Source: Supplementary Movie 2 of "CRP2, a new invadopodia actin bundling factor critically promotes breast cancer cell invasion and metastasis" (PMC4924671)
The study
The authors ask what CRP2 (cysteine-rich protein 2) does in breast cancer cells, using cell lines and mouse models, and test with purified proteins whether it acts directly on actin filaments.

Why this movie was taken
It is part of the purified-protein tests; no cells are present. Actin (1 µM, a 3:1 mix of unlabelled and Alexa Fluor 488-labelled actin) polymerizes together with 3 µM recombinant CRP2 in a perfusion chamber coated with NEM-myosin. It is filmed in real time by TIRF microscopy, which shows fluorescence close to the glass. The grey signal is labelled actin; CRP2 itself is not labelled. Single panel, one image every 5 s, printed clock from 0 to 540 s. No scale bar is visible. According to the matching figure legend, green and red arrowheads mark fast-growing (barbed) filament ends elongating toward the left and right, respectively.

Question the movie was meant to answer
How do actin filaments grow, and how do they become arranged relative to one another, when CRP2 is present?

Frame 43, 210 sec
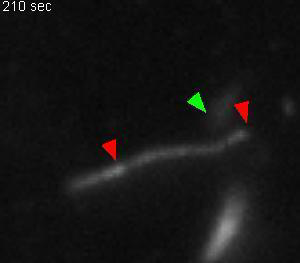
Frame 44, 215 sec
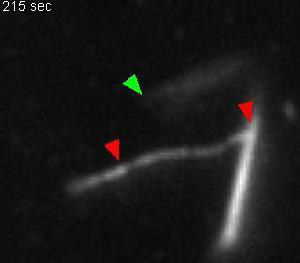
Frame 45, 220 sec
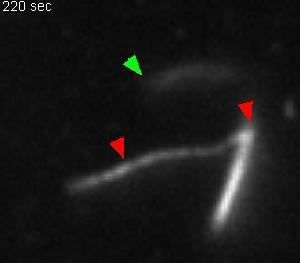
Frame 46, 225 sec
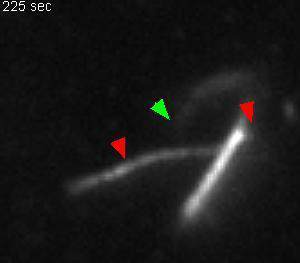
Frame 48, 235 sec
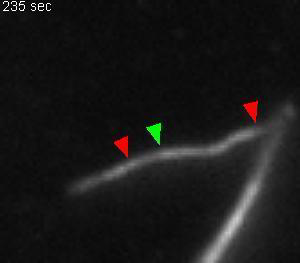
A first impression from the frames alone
Filament counts do not add up in the pointed-end arm. Seen: at 165-210 s the arm brightens from its far tip inward, which was read as a second, parallel filament whose rear stays put. By about 275-405 s that same arm is dimmer than the rest of the bundle, and earlier notes treat it as a single filament. If the parallel filament were still there, the arm should hold two filaments and match the two-filament stretch beyond the other end of the overlap. Inference: the parallel filament may have slid or shortened from its rear, the older actin may have bleached so that brightness no longer counts filaments, or the original brightening may have been the arm settling onto the glass and later lifting. The last option would weaken the evidence for parallel bundling.

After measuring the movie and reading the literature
Dim bundle arm does not prove lost filament
In one growing actin bundle, an arm that looks too dim to hold two filaments shows no halving of signal and no shrinking rear once the movie's overall brightness swings are cancelled out, so the dimness is no good evidence that a filament was lost, although brightness alone cannot prove that two are there.

Two actin filaments side by side should shine about twice as brightly as one. The first reader noticed that the rear arm of this bundle brightens at 165-210 s, as if a second filament joined, yet later looks too dim for two. This is one bundle in one movie.

The dimness is real in the raw images: at 290 s the arm gives 185-411 units from tip inward, against about 400 in the two-filament stretch. Two ordinary effects contribute. The whole filament dims and recovers, its unit going 305, 216, 313, as focus or exposure changes would do. And the stretch used for comparison gained a filament at 235 s, rising 1.8-fold.

After correction the arm does not halve. From 235 to 365 s the late/early ratio is 0.87-1.12 in four of four segments; a simulated filament loss from a receding rear would give 0.49-0.56 in all four. The rear stays within a few pixels. Smaller declines remain possible: one reference shows -13 to +4% per 100 s, another, itself brightening locally, -10 to -26%.

The arm is probably dim because this end is loosely held and sits in weaker evanescent light. It was already dim when the first filament was alone, and its tip waved by 9 pixels before the second filament appeared. Height was not measured, so the cause is inferred.

Settling helped the early brightening: the waving stopped as the second marker appeared. But the bright front then moved inward from x 86 to 178, raising the signal in eight of eight bins at x 109-173 by 0.67-1.23 units, four of them clean; the last bin fell by 0.52. Growth of a second barbed end explains this.

Several measurements oppose simple counting. In the arm bins the front added only 0.65, 0.45 and 0.21 units. The green-marked end later added about as much as the whole arm, so the arm/increment ratio is 0.65-1.25 in six of six segments, not two. A local jump occurs at 305-310 s. Brightness therefore cannot prove two filaments in the outer arm; that rests on the fixed rear and continuity.

The authors draw the second filament with its rear at the arm tip in three panels of Figure 3E, without photometry in the passages read. Movie 3 shows a stationary rear in its own second filament. The nearest counting method I opened used epifluorescence to avoid brightness variation. I judge the mismatch a brightness artefact, about 70% likely, leaving the parallel reading intact but exact counts unsafe.

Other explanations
1. Second filament slid or shortened from its rear (about 10%). A half loss with a receding rear is excluded by a check and the fixed rear. A slow loss of up to roughly 25% per 100 s is not excluded: the less favourable reference gives -10 to -26%.

2. Settling then lifting explains the arm at x below 105, the second filament starting further in (about 8%). For: tip jitter falls 9.1 to 0.6 px just as the marker appears and returns only to 1.3-1.8 px; steps there are only 0.2-0.65 units. Against: the front already moves from x 86 to 98 between 160 and 190 s by the authors' markers. Settling alone, with no second filament anywhere, is very unlikely: steps near one unit occur at x 109-157 where jitter is 0-0.2 px.

3. Uneven bleaching or labelling as main cause (about 10%). Fresh actin may be brighter, fitting the large green increments. A static spot (8.5 to 5-7.5 over 0-210 s) is too noisy to fit.

4. An extra unmarked filament at x 135-175 at 305-310 s (about 2% as the main cause). The local jump fits; no incoming filament is visible in frames 59-67.

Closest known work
Nearest is the source, PMC4924671 (opened): same filament, drawn as persistent; no photometry. Left as new: only the brightness check itself.

PMC10949937 (passages opened): counts fascin-bundled filaments by actin fluorescence against single filaments, and used epifluorescence in microfluidics to avoid fluorescence variations. Same logic; different protein and illumination.

PMC12305204 (passages opened): phalloidin-labelled filaments are mottled and fluctuate. Same warning; different label.

PMC5558965 (passages opened): CRP2 promotes actin clusters and bundles by SAXS and confocal; no filament count.

PMC1318456 (passage opened): CRP1 bundles actin; no such real-time count.

The authors' CRP3 TIRF paper (their ref. 25) was not found by search.

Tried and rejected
Raw brightness as a filament count: rejected, whole-filament swings of up to about 1.5x between frames. Green-end passage as a one-filament standard: rejected as a standard, but reported because it goes against two filaments. After 430 s the reference is unreliable (unit 169; a marked filament has joined by 490 s), so not used. Gaussian widths were unstable. First run failed on an import. My earlier wording 'almost constant' was narrowed after the slope test.

